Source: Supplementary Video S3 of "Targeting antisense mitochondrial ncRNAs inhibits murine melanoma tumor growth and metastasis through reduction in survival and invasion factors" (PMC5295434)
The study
The authors use antisense oligonucleotides to knock down antisense noncoding mitochondrial RNAs in mouse cells, and study the effects on B16F10 melanoma cells, on tumors in mice and on non-tumor cells.

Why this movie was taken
It belongs to a set of three comparing non-tumor mouse C2C12 myoblasts that were given the specific oligonucleotide (ASO-1560S), given a control oligonucleotide (ASO-C) or left untreated, and then induced to differentiate into myotubules for 4 days in medium with 5% horse serum. This file is probably the untreated culture. It is a single panel of live cells, apparently in transmitted light (phase-contrast-like), with no fluorescent marker described; the pinkish tint is not a stain described in the paper. No clock or scale bar is seen in the supplied frames; frame interval, recording length and scale are not stated.

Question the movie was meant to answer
What do the differentiated cells look like, and what, if anything, do they do during the recording?

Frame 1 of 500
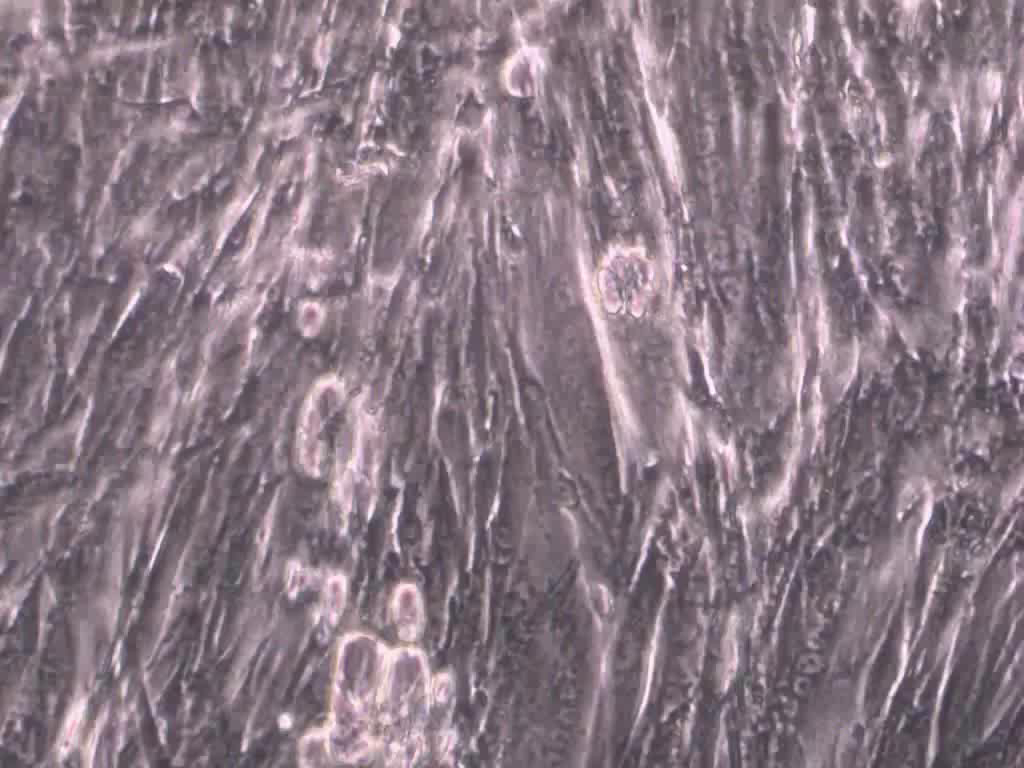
These C2C12 myoblasts have been pushed from proliferation into muscle differentiation. In this line, lowering mitogens with 5% horse serum is known to favour cell-cycle exit under MyoD and myogenin; the cells then align, and the membrane proteins myomaker and myomerger drive their fusion into multinucleated myotubes. Maturing myotubes assemble actin-myosin sarcomeres and calcium-release machinery, and some eventually twitch without a nerve. The set of movies asks whether non-tumor cells can still complete this program after the antisense noncoding mitochondrial RNAs are targeted; this culture is probably the untreated reference.

After 4 days the cells form a crowded sheet of long, tapering, mostly parallel profiles, arranged in local domains that fan out from one another, as expected when elongated cells align by contact. Several broad, smooth bands among the thin spindles, such as the one beside the rounded cluster near the centre, are probably myotubes, but nuclei cannot be counted here, so fusion is inferred from shape. Rounded, refractile bodies, single or clumped, sit on the sheet; they are probably detached or dying cells, which are common in low serum. A single frame cannot show whether any myotube contracts, so the coming frames must be checked for repeated local shortening.

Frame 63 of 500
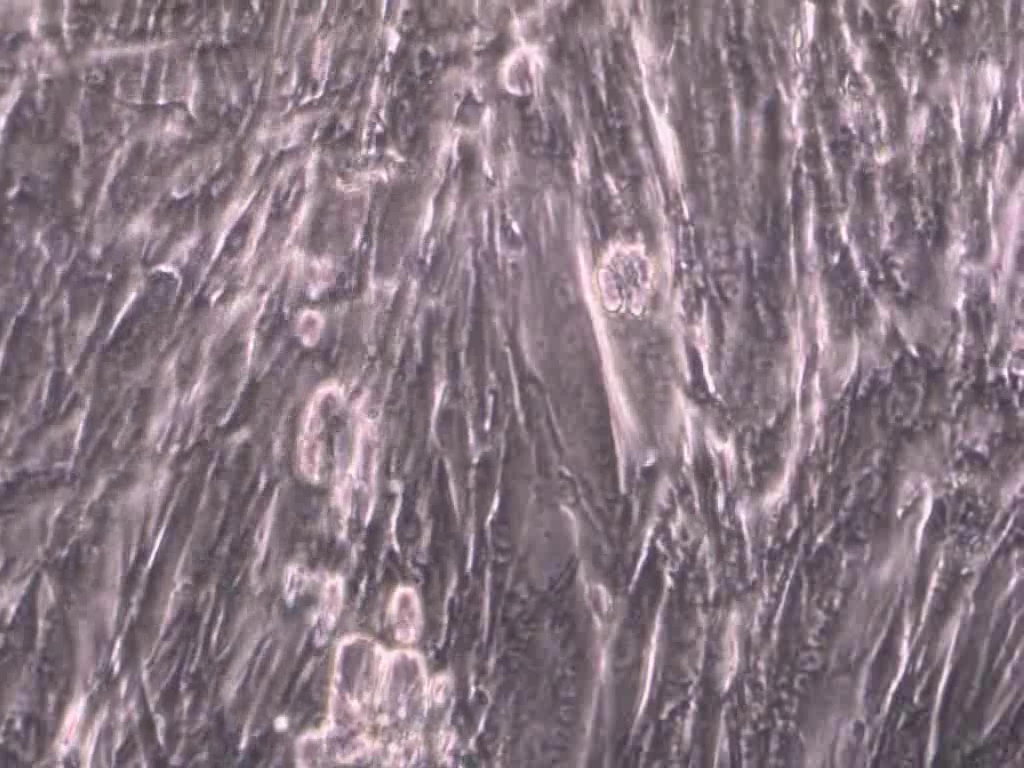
The sheet is already beating: a strip of muscle to the left of the central fan contracts and relaxes rhythmically, about once every ten frames, and is on its seventh beat at this frame. Measured against the cluster on the broad band, which hardly moves, the small rounded body jumps away from the converging end of the fan by about a third of its own width. It gets there within one to three frames and in most beats is back within about five. The wispy material above goes nearly as far, the ring-shaped body about 70% as far and the large clump roughly a third. Frame 63 catches the seventh beat near its peak.

Fast, repeated, fully reversed movement along the cell axis is what muscle contraction produces: calcium released from the sarcoplasmic reticulum lets myosin pull on actin, SERCA pumps it back, and the stretched adhesions and matrix recoil. Crawling or medium flow would leave a net shift. Because the displacement falls from the small body to the ring to the clump, the strip between them shortens by roughly 2% per beat, so a contracting myotube probably lies there, though its borders are not resolved. Weaker shifts begin together across much of the sheet, and spindles beyond the broad band move the opposite way. Whether the rhythm arises in the cells or is driven from outside cannot be told. No fusion is visible.

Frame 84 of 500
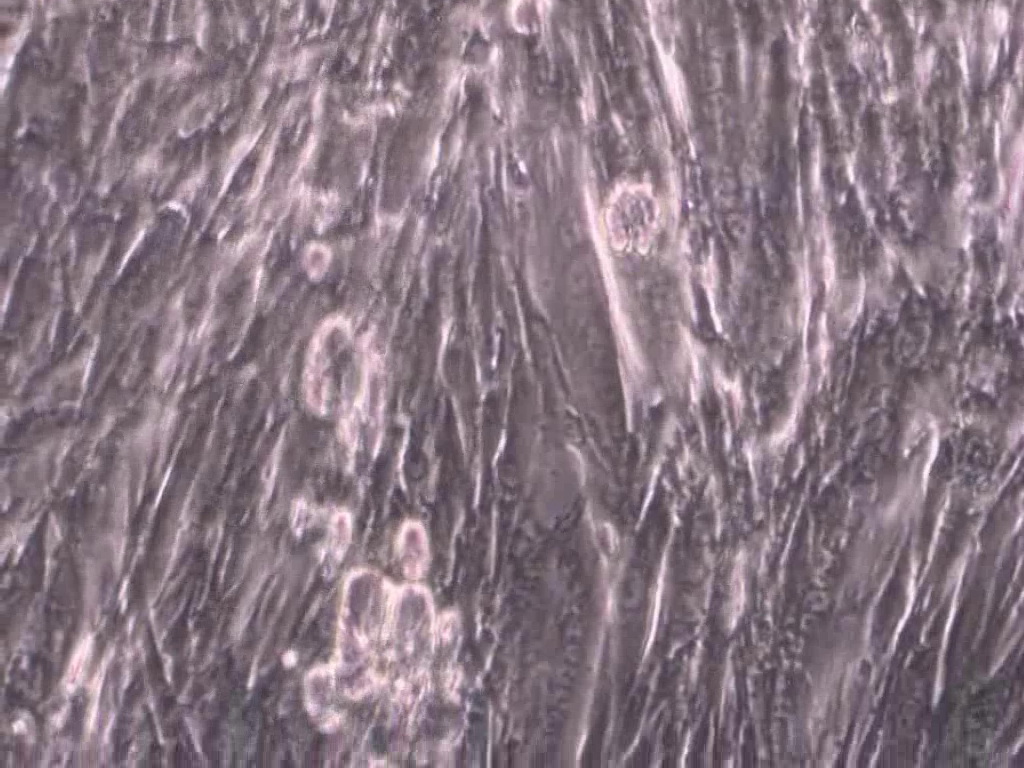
The muscle strip keeps its rhythm. It relaxes from the beat caught at frame 63, contracts again around frame 73, and once more around frame 83, so that frame 84 catches it part way through relaxation. The whole field slides together because the view moves, which is not a cell response. Measured against the cluster on the broad band, the small rounded body and the wispy material move away from the converging end of the fan and swing back in each beat. The ring-shaped body follows about 70% as far.

Each excursion is as large as the one before, and the strip returns to the same resting position between beats. That fits a myotube cycling between calcium release and reuptake against an elastic sheet, and excludes slow traction. In other C2C12 cultures, such contraction goes with maturing sarcomeres, which are not resolved here. The interval between beats stays near ten frames, a regularity that could come from a pacemaking myotube or from outside pacing. The broad band under the cluster hardly moves, and no fusion or detachment is visible.

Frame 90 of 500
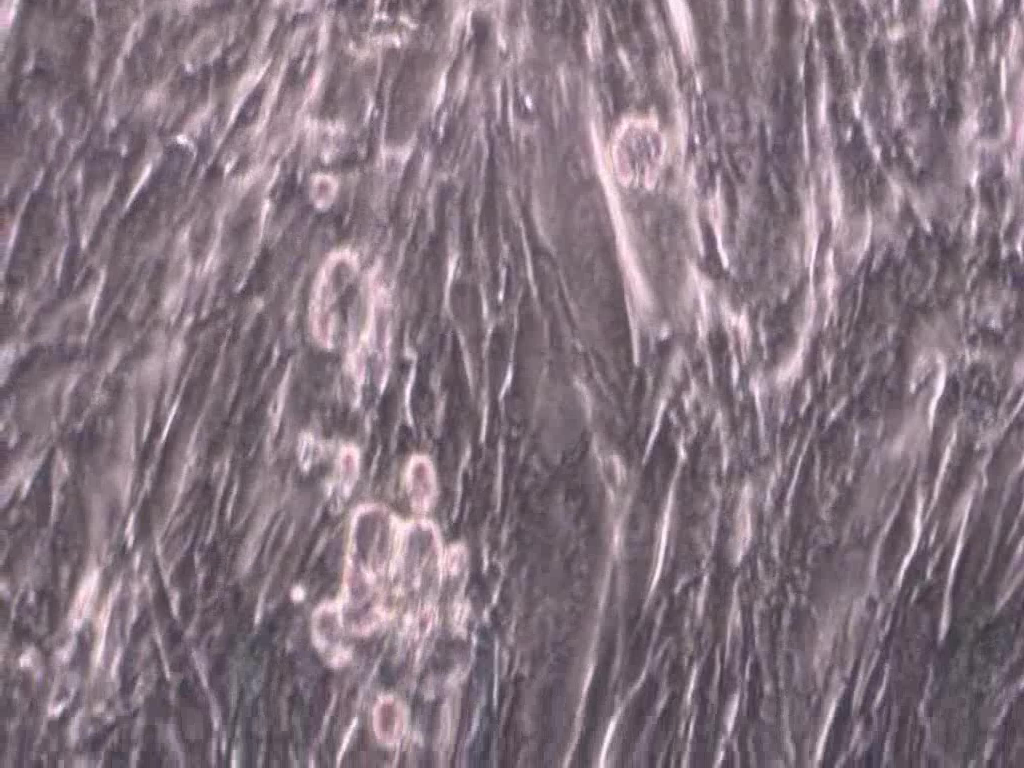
The beating strip finishes relaxing and then rests for the remainder of this short interval. Measured against the cluster on the broad band, the small rounded body moves back toward the converging end of the fan within one frame, recoiling from the beat that peaked around frame 83. The ring-shaped body follows, and both hold their resting positions while the whole view slides.

This is the diastole-like part of the cycle: calcium has probably been pumped back into the sarcoplasmic reticulum, and the stretched adhesions and matrix have pulled the strip to its starting length. Since earlier beats came about ten frames apart, a pause of this length is expected and is no sign that activity is failing. The myotube-like bands and spindles ride along with the slide without changing alignment.

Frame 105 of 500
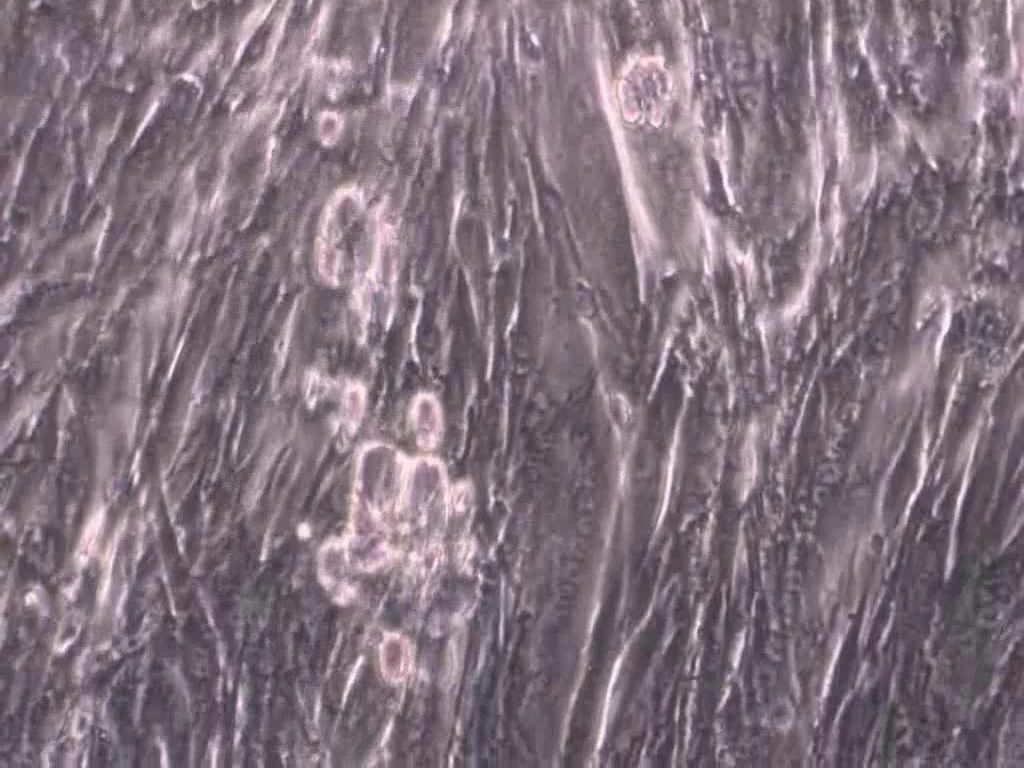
The muscle strip beats twice more on schedule, with contractions peaking at frames 92 and 102. Measured against the cluster on the broad band, the small rounded body moves away from the converging end of the fan by about a third of its width each time, then returns to where it began. The second beat is the easier one to see, because the view has almost stopped sliding.

Out-and-back motion that restores the starting position fits a myotube cycling between calcium release and reuptake, with the stretched sheet pulling it back. The ring-shaped body takes part at about 70% of the small body's excursion, and the large clump moves less, in the same phase. The pull is therefore spread along a strip of the sheet and weakens with distance, as force carried through adhesions and matrix should. The broad band hardly moves, so not every myotube-like band shortens visibly.

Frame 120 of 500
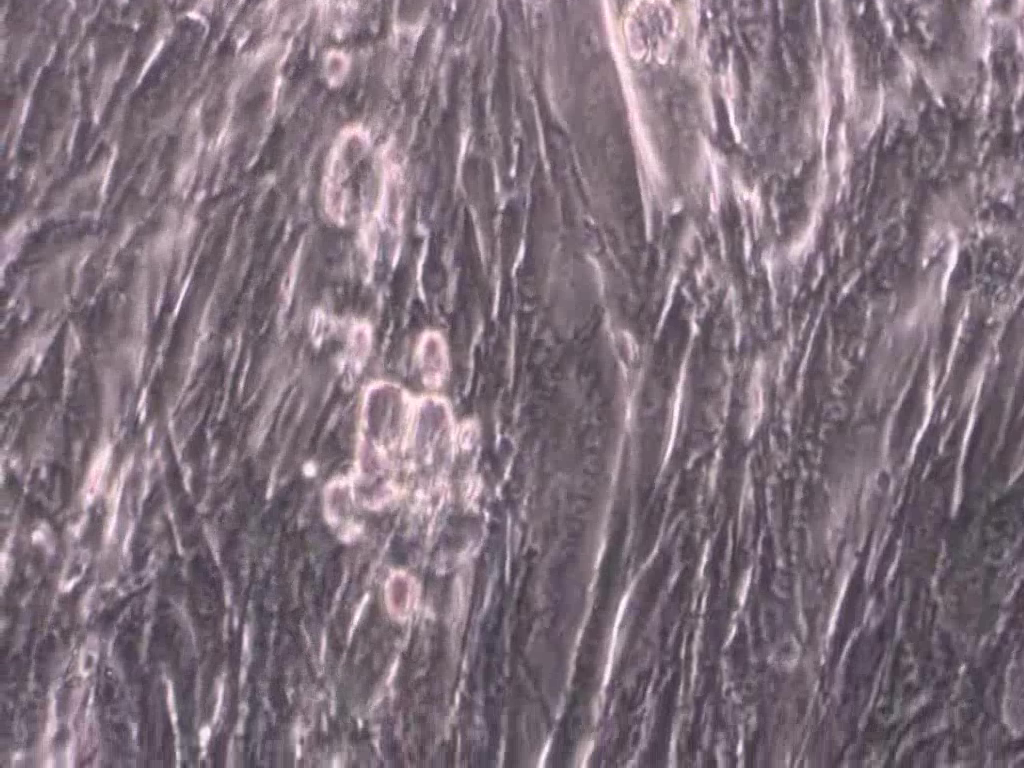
The strip contracts once in this interval, peaking around frame 113, again about ten frames after the previous beat. Measured against the cluster on the broad band, the small rounded body and the wispy material above it jump away from the converging end of the fan by about a third of the body's width. They return almost at once while the view slides on.

The ring-shaped body joins at about 70% of that excursion, and the large clump farther along the cell axis follows less. A pull that fades with distance means the tissue between these bodies is shortening, so the contracting myotube, or bundle of them, probably lies along this strip even though no single fibre edge is resolved. The timing has stayed so regular that random, independent twitches are unlikely: either one pacemaking site drives the strip or the culture is being paced. The broad band keeps its position, with no visible fusion.

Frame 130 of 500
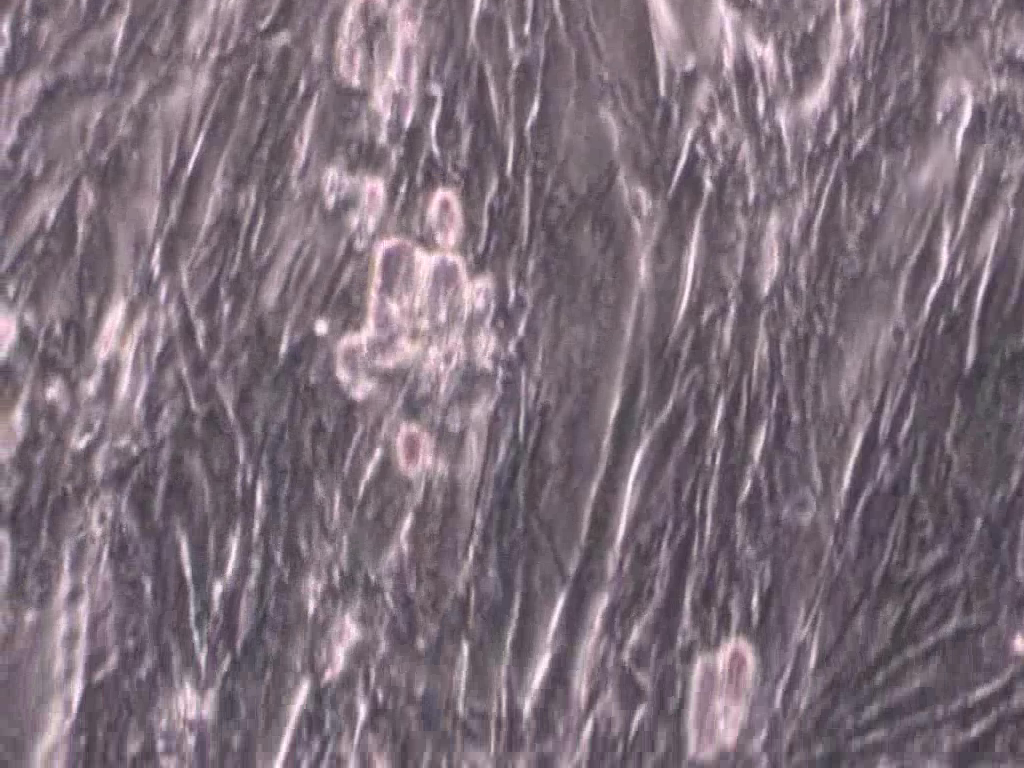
The sheet contracts twice here, once at the very start and again at frame 130, and the motion is no longer only in the original strip. In the first beat the ring-shaped body and the large clump move away from the converging end of the fan and relax within about three frames, with the ring going farther. As the second beat begins, the newly exposed cells join in. The small rounded body and the reference cluster leave view partway, but the ring and clump are enough to follow the rhythm, whose interval is still about ten frames.

The newly exposed edge shows another alignment domain, where fine spindles run obliquely to the broad myotube-like bands. These spindles move obliquely back toward the fan while the clump moves away from it. The two domains therefore move in opposite directions at the same moment, which view drift cannot do. In other C2C12 cultures, contact guidance makes such boundaries and fusion occurs mostly between aligned cells; no fusion is visible here.

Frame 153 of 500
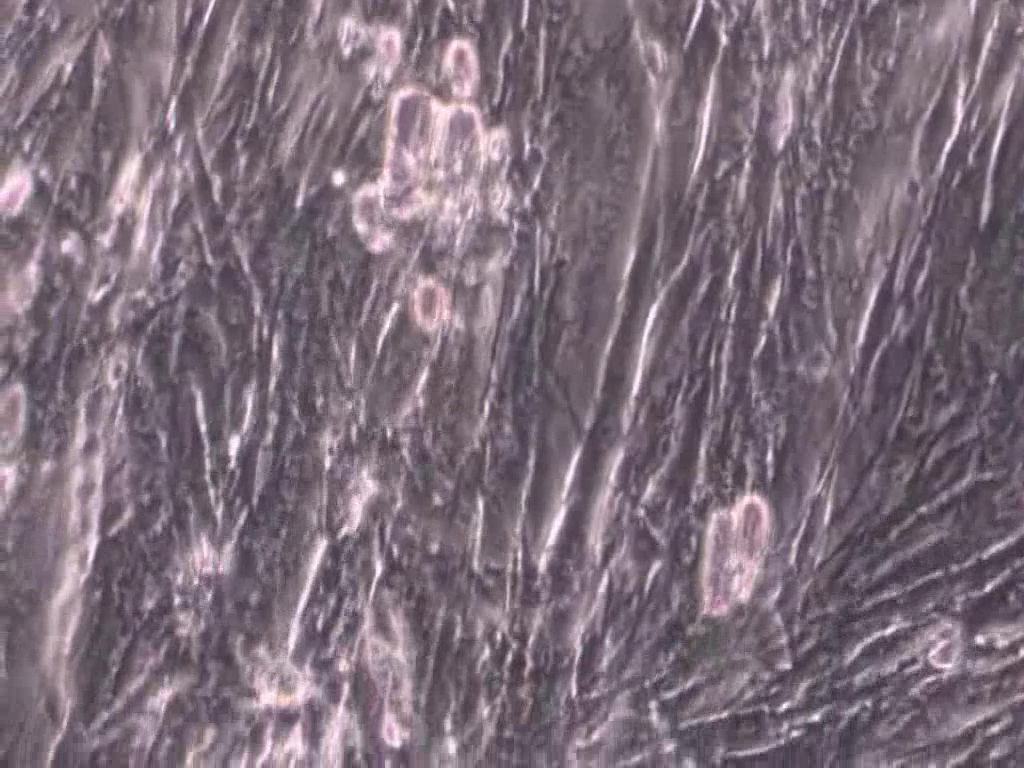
The muscle sheet goes on beating as new regions come into view. It relaxes from the contraction at frame 130, then contracts at about frames 140 and 150. In each beat the large clump of rounded bodies moves away from the fan, while the paired rounded bodies and the oblique spindles beside them are pulled back toward it. The long bands between them hardly shift. Everything begins to move together and recovers within a few frames, although the view is sliding throughout.

Opposite movements on the two sides of the bands mean that some stretches of the sheet shorten while others are stretched passively. Contracting myotubes probably lie in more than one domain and release calcium nearly in step. Electrical spread, mechanical coupling or outside pacing could each keep them in time.

More of the oblique domain is now exposed, with fine spindles turning sharply away from the broad bands. In other C2C12 cultures, crowded cells settle into such domains by aligning with neighbours. The spindles keep their arrangement after each beat, with no visible fusion or detachment.

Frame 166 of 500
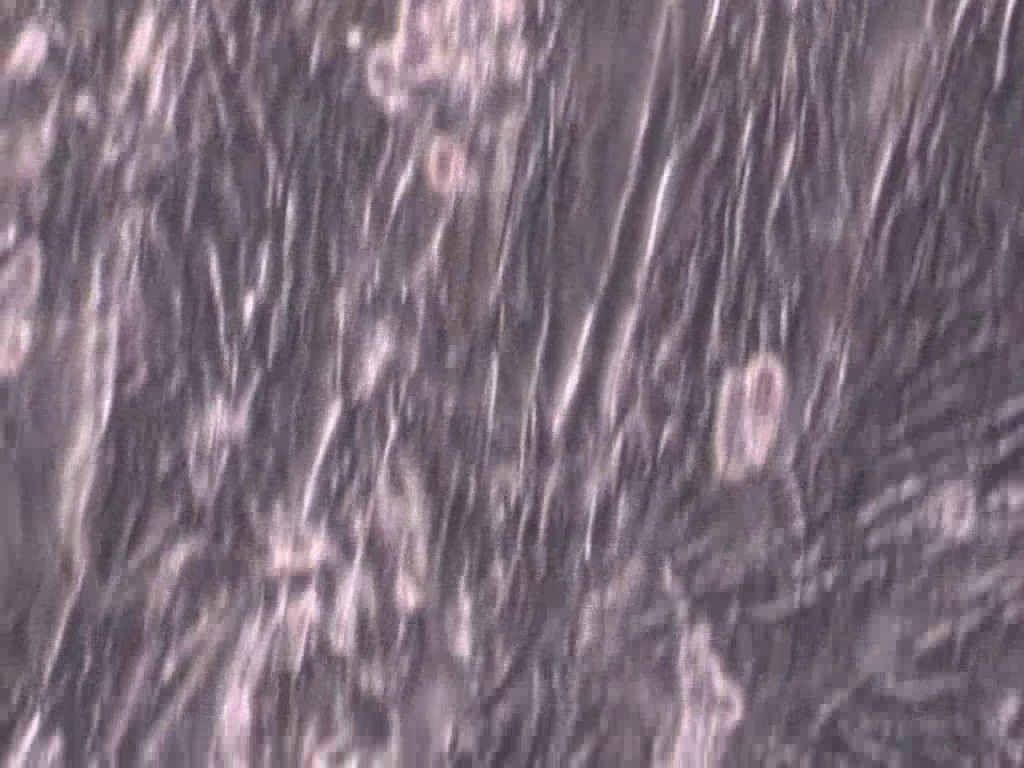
The sheet relaxes from the beat at frame 150 and contracts again around frame 160. The paired rounded bodies and the oblique spindles around them move obliquely back toward the fan, while the large clump moves away from it and the V-shaped spindles shift sideways. The paired bodies and the ragged cells across from them separate by a noticeable fraction of a body width and come back together by about frame 166. The long myotube-like bands between these domains move least. The loss of crispness near the end comes from the rapid slide of the view, so it should not be read as cells stretching or coming loose.

Contraction is therefore not confined to the patch seen first: this region, several cell lengths away, keeps the same interval. Calcium-driven shortening in separate domains, acting on one continuous sheet, would give such a mixture of pulling and stretching.

The slide exposes a ragged, refractile strand near the boundary between the parallel bands and the oblique spindles. It is probably a retracted or dying cell with attached debris, though a collapsed myotube is possible. It entered view already in this form, so no detachment was witnessed.

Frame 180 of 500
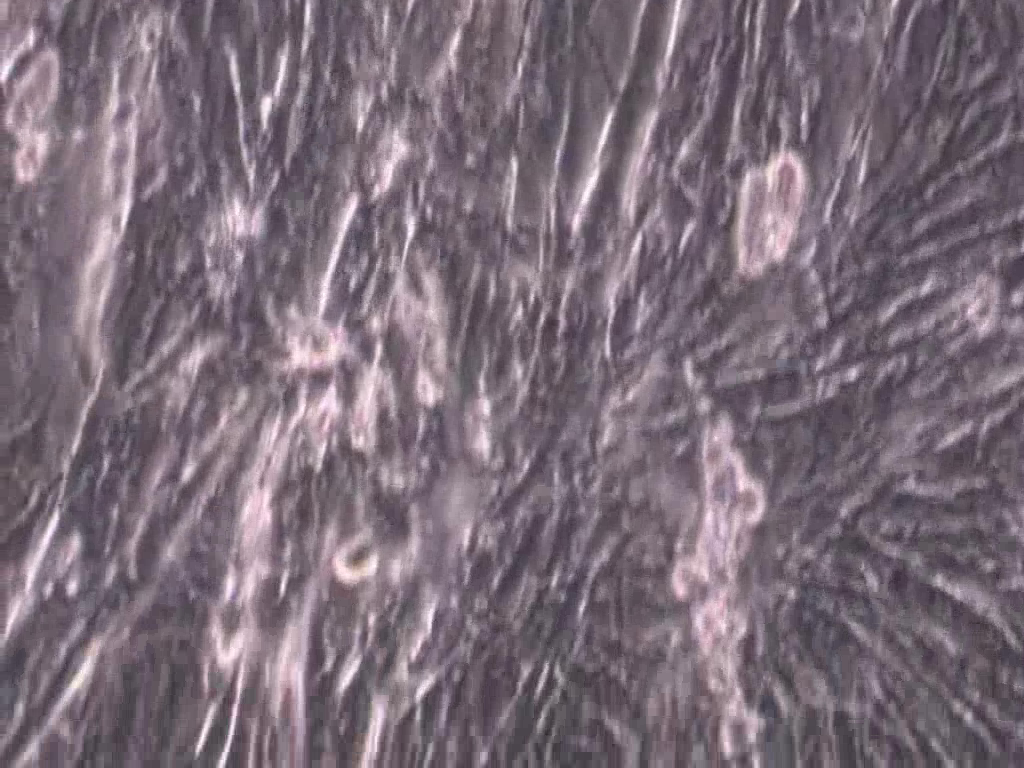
The muscle sheet beats around frame 171 and is contracting again at frame 180. The paired rounded bodies and the splayed cluster across from them are pulled apart each time and come back together between beats. The oblique spindles move with the paired bodies, and the cells around the splayed cluster move away on the other side. Because the separation reverses while the view slides steadily, it belongs to the tissue. The interval is still about ten frames, so cells far from the first active strip share its rhythm.

With more of the ragged strand exposed, it is a long beaded chain of refractile blebs. A row of dying cells or a collapsed, blebbing myotube would look like this; it rides with the beat and does not break up or detach. Beside it, fine spindles fan out over a wide arc, a break in the parallel alignment. In epithelial sheets, cell extrusion correlates with such alignment defects (PMC10112887). Whether that, or repeated stretching at the boundary, explains the debris here is a guess.

